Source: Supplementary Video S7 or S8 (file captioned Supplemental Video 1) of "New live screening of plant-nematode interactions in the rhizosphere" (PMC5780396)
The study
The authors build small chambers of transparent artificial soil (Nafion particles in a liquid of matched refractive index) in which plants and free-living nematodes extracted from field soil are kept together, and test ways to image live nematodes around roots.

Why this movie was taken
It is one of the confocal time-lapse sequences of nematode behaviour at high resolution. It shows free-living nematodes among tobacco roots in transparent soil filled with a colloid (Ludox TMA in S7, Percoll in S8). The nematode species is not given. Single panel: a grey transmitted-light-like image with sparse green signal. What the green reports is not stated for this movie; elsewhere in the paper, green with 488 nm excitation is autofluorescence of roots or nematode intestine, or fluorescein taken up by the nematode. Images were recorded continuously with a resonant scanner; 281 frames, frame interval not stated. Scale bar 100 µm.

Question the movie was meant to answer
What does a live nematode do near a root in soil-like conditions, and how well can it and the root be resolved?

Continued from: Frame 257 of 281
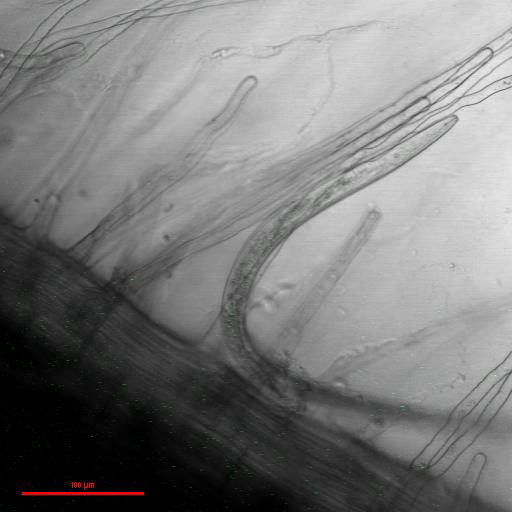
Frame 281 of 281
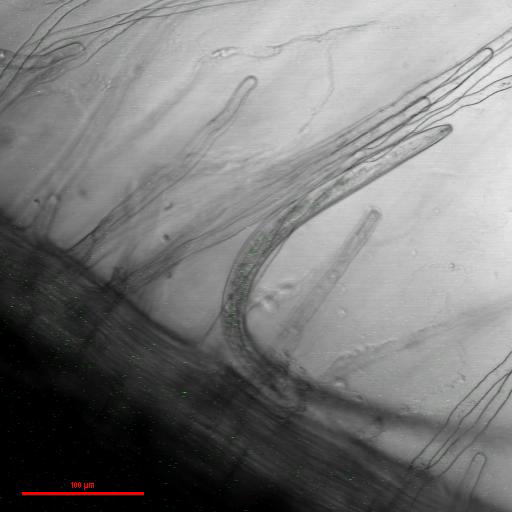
The nematode ends the movie by swinging its rear body once more and slightly bending or tilting its head end, rather than crawling away. The blurred rear swings toward the root over the first few frames, by a micrometre or two near the bend and 5 to 10 µm farther out, then settles with a slow further drift. The deep bend keeps its place. The free end follows with a small step at the start and a clearer one near the end, leaving its tip about 10 µm away, partly back along the body and partly away from the hair bundle.

The dark centre of the bulb-like body and the granules behind it stay within about 2 µm, so the arm as a whole does not withdraw. Only the last 60 µm or so bends, and its apparent shortening probably reflects tilting in depth. Most hairs stay still. The dark mark near the tip remains throughout, now as two close spots, consistent with a small mouthpart.

Over the movie, the animal alternates holds, sweeps and short reversible slides without leaving the root, which suits local probing. Hairs and body outline resolve well, whereas inner root tissue and any feeding do not; the free end is very probably the head.

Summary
A nematode bends by shortening muscles along one side of its body wall against pressurised fluid and an elastic cuticle. At this scale drag dominates, so a pause probably means forces are near balance. Times are frame numbers because the frame interval is unknown.

Throughout, the animal stays hooked beside the tobacco root, with its rear body continuing out of focus along the root. Its free end, very probably the head, sweeps rapidly between frames 12 and 14. The rear swings at 19 and the free end sweeps again at 20, reaching a root-hair bundle. The end reverses its curl by 55, and the body creeps about 5 µm forward before holding to about 104. It steers into an S-shape by 125 without quite stopping, curls and creeps 6 to 7 µm by 163, advances a similar amount by 198, and pulls back by 209. Further sweeps come at 210, 241 and 257. The rear swings at 208 to 212, 218, 228 and 253. An advance of 13 to 18 µm by 252 follows a backward slip at 228, so no sustained crawling appears.

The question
The movie answers this partly. It clearly shows a live nematode alternating holds, fast sweeps, local steering and short, partly reversed slides near a root (12–20, 20–55, 163–212 and 228–257). Exploratory head probing is the likeliest reading, but no stimulus was tested. No feeding or root penetration is visible, although limited resolution could hide either.

Body outline, granules and many root-hair walls resolve well (55, 163 and 218). A bulb with a dark centre lies about 55 µm behind the tip. It changes from ring to spot with focus (55–90) but keeps its place along the body. A thin line ending in a knob 10 µm behind the tip (241–252) resembles a short stylet. Together they resemble the head of a stylet-bearing soil nematode, some of which feed on fungi or root hairs (PMC11206008), but the species and diet are not shown. The rear body stays blurred and inner root tissue is dark throughout.

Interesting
1. The deep bend stays near its place while the body on either side pivots or slides (163–198 and 228–252). Three of the five sweeps follow a rear swing by one to four frames (19, 208 and 253). The rear may therefore reset the body's hold before the head moves. The order is clear, but five sweeps are few and the link is a guess. Tracking curvature along the whole body in 3D would test it.

2. Sweeps of about 17 to 80 µm take one or two frames, between holds or slow drifts of up to about 50. This could be switching between motor states, or release of stored elastic energy; only the sweep at 210 began from a curl flattened against a nearly fixed tip. Calcium imaging in a transgenic nematode, with known frame times and with or without hair contact, could separate them.

3. My early notes said the hairs stay still, and nearly all do, to within about 0.2 µm. One slender hair-like process near the rear body shifts about 3 µm in the same single frames as the sweeps at 20 and 210, so sample drift or refocusing cannot explain it. It does not move with the rear swings at 218 and 228. The worm is probably displacing it near the bend, but the contact is not resolved. Fast z-stacks and measured hair stiffness would turn this into a contact force.

